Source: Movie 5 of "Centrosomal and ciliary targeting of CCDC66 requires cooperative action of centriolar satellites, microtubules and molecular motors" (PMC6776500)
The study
The authors use live imaging, photobleaching and particle tracking in cultured human cells to ask how CCDC66 reaches centrosomes and cilia, and what part centriolar satellites (membrane-less granules that cluster around the centrosome), microtubules and motors play.

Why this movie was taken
It belongs to a set of close-up movies (3 to 5) accompanying the description of satellite behaviour in living cells. The cells are most likely human retinal pigment epithelial (RPE1) cells stably expressing GFP-CCDC66, which marks both centrosomes and satellites; the caption does not confirm the line, and no drug treatment is mentioned. One small cropped panel, shown in false colour that appears to run from purple (dim) to yellow-white (bright). No label says which spots are satellites and which, if any, is a centrosome. The printed clock runs from 0 to 165 s over 34 frames, about 5 s apart. A scale bar is drawn, but its length is not stated.

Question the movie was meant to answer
How do individual fluorescent spots behave over time, in position, number, size, brightness and relation to their neighbours?

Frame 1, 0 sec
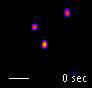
CCDC66 in these cells, probably RPE1, is shared between the centrosome, which organises the microtubules, and centriolar satellites, granules with no membrane that are held together by protein-protein contacts, largely on the scaffold PCM1. Work in other systems shows satellites gathering around the centrosome along microtubules, with dynein at least partly driving their inward movement [PMC5219025]; they are also thought to diffuse locally. They are thought to store and deliver centrosomal and ciliary proteins, and because they lack a membrane, they could in principle fuse, split or exchange molecules with the cytosol. Following GFP-CCDC66 spots over 165 s tests which of these behaviours occur.

At the start, CCDC66 is concentrated in three compact, well-separated granules, with very little signal between them, so at this display setting the diffuse cytosolic pool is not visible. The granule nearest the middle is the brightest and probably holds the most GFP-CCDC66; the other two are somewhat dimmer. A much weaker spot near the clock may be a small or out-of-focus granule. Each spans only a few pixels, so its true size, or whether it is a tight cluster, cannot be judged. All three are probably satellites: in the companion recordings the signal collects in one large lobed mass, probably the centrosome with satellites packed around it, at least ten times the area of a typical isolated granule, and nothing here resembles that mass. A lone centrosome is still not excluded, as no centriole is marked. Nothing yet shows motion or contact.

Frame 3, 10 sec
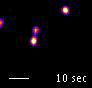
The brightest CCDC66 granule is travelling toward its dimmer neighbour. It covers roughly half a scale-bar length in 10 s, with two successive steps in broadly the same direction, the second longer. The neighbour shifts only slightly, so the brighter granule does most of the closing. Such a run would fit motor-driven transport along a microtubule, but two steps cannot exclude diffusion, and no microtubule or centrosome is marked to tell inward from outward. This mobility makes it less likely, though not impossible, that this granule is a centrosome. The distant third granule drifts much less.

The two approaching granules remain distinct peaks joined by weak signal. This could be early contact, or simply overlapping blur, so fusion is not shown. The dimmer one faded at 5 s and recovered by 10 s, while the third brightened and another granule appeared at the field's edge. Movement through the focal plane explains these changes more readily than rapid loading of CCDC66. The faint spot near the clock is gone.

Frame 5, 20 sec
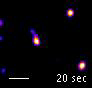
The bright CCDC66 granule stops its run and makes and breaks contact, or apparent contact, with its neighbour. By 15 s it has stepped slightly away and a dark gap opens where weak signal had joined them at 10 s. By 20 s it has shifted sideways and partly back, the neighbour is a faint streak joined to it again, and it is itself drawn out toward the streak. Their spacing goes from just over half a scale bar to about 0.6, then back to roughly half. This weakens the case for sustained motor transport: a short run followed by local diffusion, or a brief tether near the neighbour, fits as well.

Both this granule and the distant third dim at 15 s and recover at least partly at 20 s, which suggests a shared focus change. The neighbour does not recover, so although the two may be touching or beginning to merge, the neighbour leaving focus would look similar, and no CCDC66 transfer is shown.

The third granule drifts about a quarter scale bar, so it is mobile too. A bright granule appears near the clock within 5 s, probably arriving from another plane or running in from outside the crop rather than assembling there.

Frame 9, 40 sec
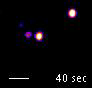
The two neighbouring CCDC66 granules stay together without fusing, and their apparent contact is intermittent. By 25 s a dark gap separates them, so the linked shape at 20 s was not lasting fusion; weak signal joins them again at 30 s, and a gap returns at 35 s and 40 s. They keep a spacing of about half a scale bar while the dimmer granule swings back and forth around the brighter one, ending beside it at 40 s. Such steady spacing with changing orientation could reflect a loose tether, brief sticking between surfaces, or a shared microtubule or cytoplasmic pocket, though the dimmer spot may not be the same granule in every frame and blur alone can bridge the pair when they are closest. Closely paired centrioles are another, less supported, possibility.

The bright granule mostly jiggles in place, with a larger step at 40 s, and shows no sustained run. The distant third dims at 30 to 35 s, then brightens strongly by 40 s while its partners do not follow, so its own vertical movement is likelier than a shared focus shift. The granule near the clock vanishes within 5 s, and fainter ones come and go, probably crossing the focal plane rather than dissolving.

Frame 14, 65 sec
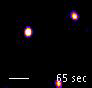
The two neighbouring CCDC66 granules now come together and may fuse, though not in one clean step. At 45 s they form a single bright body drawn out toward the dimmer partner's side, but at 50 s a dim granule lies about three-quarters of a scale bar away. Either they touched and separated, or they merged and this is another granule, perhaps the faint one nearby at 40 s. From 55 s only one granule remains. It is dimmer at first, then larger and brighter at 60 s, as fusion would predict, but focus changes and display saturation prevent a check that the CCDC66 signals add up. The changing spacing weakens the tether and paired-centriole ideas.

The bright granule also creeps in one general direction, covering over half a scale bar in 25 s, with its longest step last. Slow or intermittent microtubule transport would fit, as would biased-looking diffusion. The distant third drifts little. Two granules flash at the crop's edge at 45 s, while another enters near the clock and persists.

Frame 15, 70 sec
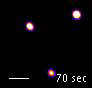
The CCDC66 granules move largely independently, and the one near the clock makes the biggest move, shifting about two-thirds of a scale bar away from the crop's edge in 5 s. Its similar brightness suggests that it is the same granule. A step this long would suit a motor-driven run along a microtubule, but a single step cannot show sustained, directed travel. The bright, possibly merged granule moves about a third of a bar, and the distant third only slightly. Drift of the whole cell or stage cannot explain such unequal steps.

No dim partner reappears beside the bright granule, which is compatible with fusion but also with the partner lying out of focus. The third granule becomes larger and much brighter with no visible partner joining it, probably by moving into focus. That weakens the earlier brightening at 60 s as evidence for fusion, since a lone granule can change just as much. Both granules now saturate the display, so their CCDC66 content cannot be compared.

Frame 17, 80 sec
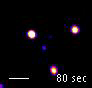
The distant third CCDC66 granule, until now the least mobile, switches abruptly to fast movement. It barely shifts up to 75 s, then appears to move nearly a full scale bar within 5 s, the longest step so far. No spot remains at its old position, so it is probably the same granule. A pause followed by a jump would suit intermittent motor transport along a microtubule, but one step cannot show a sustained run.

The bright granule moves in roughly the same direction at the same time, though less than half as far, while the one near the clock hardly moves. That argues against whole-field drift, but shared microtubules or local cytoplasmic flow could move the first two together.

The third also dims and looks smaller again, supporting a focus change behind its earlier brightening. A weak granule emerges almost a bar from the bright one, probably rising into focus; it could be the lost partner, so fusion remains unproven.

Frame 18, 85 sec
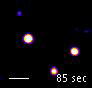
The third CCDC66 granule makes a second long step, slightly more than one scale bar in 5 s and almost in line with the first, and closes from over two bars to about 1.4 from the granule near the clock. Its similar brightness and the lack of a comparable spot at its old position suggest the same granule. Two such steps on one heading after a long quiet period strengthen the idea that it has entered a faster state, perhaps by engaging a microtubule motor. Exchange with another granule between frames, or passive movement with local flow, remains possible.

The bright granule shifts only about a quarter bar and the one near the clock almost not at all, so movement of the whole cell or stage cannot explain the jump. The bright granule also enlarges by about a third as the weak granule seen at 80 s disappears. It could have absorbed it, since a granule can cross such a gap between frames, but no contact is seen, and either one moving relative to the focal plane would look the same. Another weak granule appears on the far side of the bright one, too distant to identify confidently as the same granule.

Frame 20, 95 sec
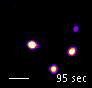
The third CCDC66 granule stops as abruptly as it started: after two long steps it moves only about a tenth of a scale bar in each of the next two intervals. A short run between quiet periods fits intermittent motor transport, with the granule perhaps detaching from its track or becoming tethered, though brief local flow could do the same.

The bright granule stays enlarged at 90 s while creeping a tenth of a bar, then moves over a quarter bar and shrinks somewhat by 95 s, when it carries a small dim shoulder on the side facing the third granule. Swelling followed by a shoulder would suit a dim granule that had lain over it, or merged with it, and is now coming away; a new dim granule touching it, or blur from movement during exposure, would also fit. No separate partner was visible at 90 s, and one frame cannot separate these.

The granule near the clock dims at 90 s while the third enlarges, then recovers by 95 s, so individual vertical movement is likelier than whole-field defocus or CCDC66 loss. A weak granule becomes clearer about one bar from the third, possibly one of the faint edge spots moving inward.

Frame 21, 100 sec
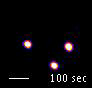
The CCDC66 granules make short, individual movements, with no long run and no lasting contact. The third moves about 0.3 of a scale bar, more than in the two intervals after its fast run but far less than during it, so its pause gives way to local wandering, which diffusion or a loose tether could explain. The bright granule moves just over 0.2 of a bar away from the side where its shoulder was, and the one near the clock moves nearly as far on a different heading. A small shared drift could contribute, but cannot explain all three.

The shoulder has gone, no separate dim granule lies beside the bright one, and the bright granule has shrunk clearly from its size at 85 to 90 s. A small granule coming off and leaving focus would do this, as would the end of an overlap in depth, or the bright granule itself shifting in focus; with no second body seen, splitting is not shown. The weak granule near the third fades almost completely without anything reaching it, while the granule near the clock brightens, which fits individual vertical movement better than dissolution or transfer of CCDC66.

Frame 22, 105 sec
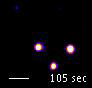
The bright CCDC66 granule breaks out of its small local movements with a step of just over half a scale bar in 5 s. Continuity of position makes it the best match for the earlier bright granule, and it now moves toward both other granules, closing from about two bars to 1.6 from the third and from about 1.7 to 1.2 from the one near the clock. Its previous step led away from the third, so it has probably reversed direction. A reversal suits either diffusion or alternating motor transport, and weakens the idea of one steady directed creep.

The third moves only about 0.15 of a bar and the granule near the clock hardly at all, so cell or stage drift cannot explain the step. No granules touch, and no bright partner is left behind, so neither fusion nor splitting is shown. The granule near the clock dims while the moving granule and the third hold their signal, compatible with a small focus shift of that one granule. A very weak spot appears far from all three, probably rising into focus.

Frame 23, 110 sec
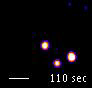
The three CCDC66 granules draw closer together without touching. The third makes the largest step, nearly 0.4 of a scale bar, and closes from about 1.2 to 0.8 bars on the granule near the clock, which shifts over 0.2 of a bar toward the third's side. The formerly brightest granule advances a further third of a bar, reducing its gap to the third from 1.6 to 1.4 bars. Its progress toward the others makes an isolated jump less likely, but slowing and a changed heading still fit diffusion as well as a motor run.

The third moves almost at right angles to the other two, so shared drift cannot explain the convergence. Transport toward a common site is possible, but one interval of tightening could be chance, and no centrosome is marked.

The third is now clearly the brightest and looks slightly larger, with nothing seen joining it, so focus remains likelier than CCDC66 uptake. Two weak spots appear far away as an earlier one vanishes, probably crossing the focal plane.

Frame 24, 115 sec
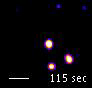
The three CCDC66 granules stop converging as a group. The granule near the clock reverses, moving about 0.3 of a scale bar away from the third after its previous step toward the third's side. The third moves about 0.15 of a bar in roughly the same direction, but their gap still widens from about 0.8 to 0.95 bars. The formerly brightest granule keeps approaching the third, from about 1.4 to 1.25 bars. One granule reversing so soon favours local wandering or back-and-forth transport, and weakens the idea of steady delivery to a common site.

The third dims and looks slightly elongated while the formerly brightest granule brightens. They do not touch, so opposite focus shifts are likelier than CCDC66 transfer, and the elongation is too small to suggest splitting. Of the two weak distant granules, one stays almost in place; the other may have moved just over half a bar, though replacement by another granule is possible.

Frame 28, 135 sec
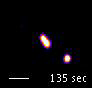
The brightest CCDC66 granule first enlarges in place, then stretches, possibly separating into two. It swells by 125 s, stays rounded at 130 s, and by 135 s becomes a narrow body about two-thirds of a scale bar long with hints of two peaks. One end stays near its old site while the other reaches away from the third granule. Earlier fusion followed by splitting could explain this, as could two granules previously overlapping in depth, or pulling on one granule. Movement during exposure could also stretch it, so fission is unproven.

The granule near the clock fades while shifting about 0.2 of a bar, then vanishes by 125 s. Its loss coincides with the swelling, but it was about 1.3 bars away and drifting away, so leaving focus or passing beneath the clock is likelier than joining. The third wanders locally, and the approach between it and the brightest granule stalls.

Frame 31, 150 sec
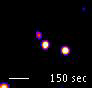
The brightest CCDC66 granule resolves into two, a brighter one and a dimmer one. At 140 s they are about 0.45 of a scale bar apart and joined by weak signal; by 145 s the gap is nearly 0.6, and at 150 s it is similar with darkness between them. This persistence makes motion blur, or stretching of one granule, a poor explanation for the elongated body at 135 s. The brighter granule stays nearly in place while the dimmer one moves about 0.2 of a bar away from it, as if a merged granule were splitting, perhaps pulled by a motor. Still, two granules that had only overlapped or briefly touched would separate the same way. The dimmer one's brightness rises and falls, probably through focus, so their relative sizes, and how the CCDC66 was divided, cannot be measured.

The third granule moves little until 145 s, then steps about 0.3 of a bar, narrowing its gap to the brighter granule of the pair from about 1.2 to 1.0 bars. Another bright granule enters at the crop's edge by 140 s and persists, adding to the local number through arrival, not splitting.

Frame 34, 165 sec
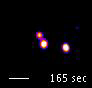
The separated CCDC66 pair stays together but does not refuse. Its gap holds near 0.6 of a scale bar until 160 s, then narrows to about 0.5 at 165 s with weak signal between the two again. As this could be renewed contact or overlapping blur, the movie ends with re-fusion unresolved. Staying close could reflect a loose tether or a shared pocket of cytoplasm.

At 155 s the usually brighter granule dims below its partner, then recovers by 160 s, probably through opposite focus shifts rather than CCDC66 exchange. This confirms that brightness does not report which of the two is larger, so an even split, an uneven one, or the parting of two unrelated granules all remain open.

The third granule steps a third of a bar toward the pair by 160 s, then almost exactly retraces it, ending about 1.1 bars away. Such a reversal favours confined wandering or back-and-forth transport over steady delivery. The granule at the crop's edge fades and is gone by 160 s, probably leaving the crop or focal plane.

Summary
CCDC66 is concentrated in compact granules, probably centriolar satellites, which other work describes as membrane-less, PCM1-based particles that move around the centrosome, partly by dynein [PMC5219025]. Here they spent most of the time wandering locally, typically by little more than a tenth of a scale bar per 5 s, with occasional larger displacements. The initially brightest granule approached a dimmer neighbour by 10 s, and the two then alternated between joined (10, 20 and 30 s) and separate (15, 25 and 35 s). They formed one body at 45 s, and from 55 s only one granule remained, compatible with fusion or with loss of the partner from focus. The third granule was quiet until 75 s, then moved about two scale bars in nearly a straight line by 85 s and slowed abruptly, as intermittent motor transport would predict. Three granules converged at 105–110 s, but one reversed by 115 s. The formerly brightest granule swelled at 85–90 s and shrank again, with a brief shoulder at 95 s; it swelled once more at 125 s, stretched at 135 s and resolved into two by 140 s. These stayed close and were joined by weak signal again at 165 s. Other granules came and went, probably through focus or the crop edge.

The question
Partly answered. Position is clearest: granules move independently and change pace, mostly making small steps, with fast displacement at 75–85 s and reversals at 115 and 160–165 s. Number changes through arrivals and losses (45, 125, 140, 160 s) and apparent joining and separation. Neighbours approach, appear to touch and part repeatedly (10–35 s), may fuse (45–65 s), and one body becomes two (125–150 s). The last sequence is the strongest, but overlap in depth could mimic splitting. Size and brightness fluctuate without visible contact (70 s, and the swelling at 85–90 s), so focus and display saturation prevent measurement of CCDC66 content, and swelling alone does not show fusion. The movie cannot identify a centrosome, inward direction or motor, although nothing in the crop resembles the large central mass, probably the centrosome and its clustered satellites, in the companion recordings.

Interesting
First, the granule followed as the brightest wandered about 1.2 bars away by 70–75 s, yet from 110 s it remained within about 0.2 bar of its starting position, taking smaller steps from 115 s and later again showing a dimmer partner on the same side. This could indicate a preferred site or tether; I have low confidence, because identity may have switched and chance could suffice. Longer three-dimensional tracking with labelled microtubules and centrioles would test it.

Second, the third granule switched from quiet to fast, paused, and then wandered with steps about half as long again as before its run, so it did not fully return to its earlier state. The bright granule also moved partly its way during the run, though the two moved independently at other times. This could mean motor engagement on shared tracks followed by a looser hold, or local flow. I am moderately confident of the switch, but not of its cause. Faster imaging, microtubule depolymerisation and dynein inhibition would help separate these.

Third, apparent contacts did not always produce one rounded granule (10–35 s, 140–165 s). Slow coalescence, adhesive clustering or mere overlap could explain this; confidence is low to moderate. Super-resolution volume imaging, with photoconversion of one granule's CCDC66, would show whether the granules touch and exchange protein.

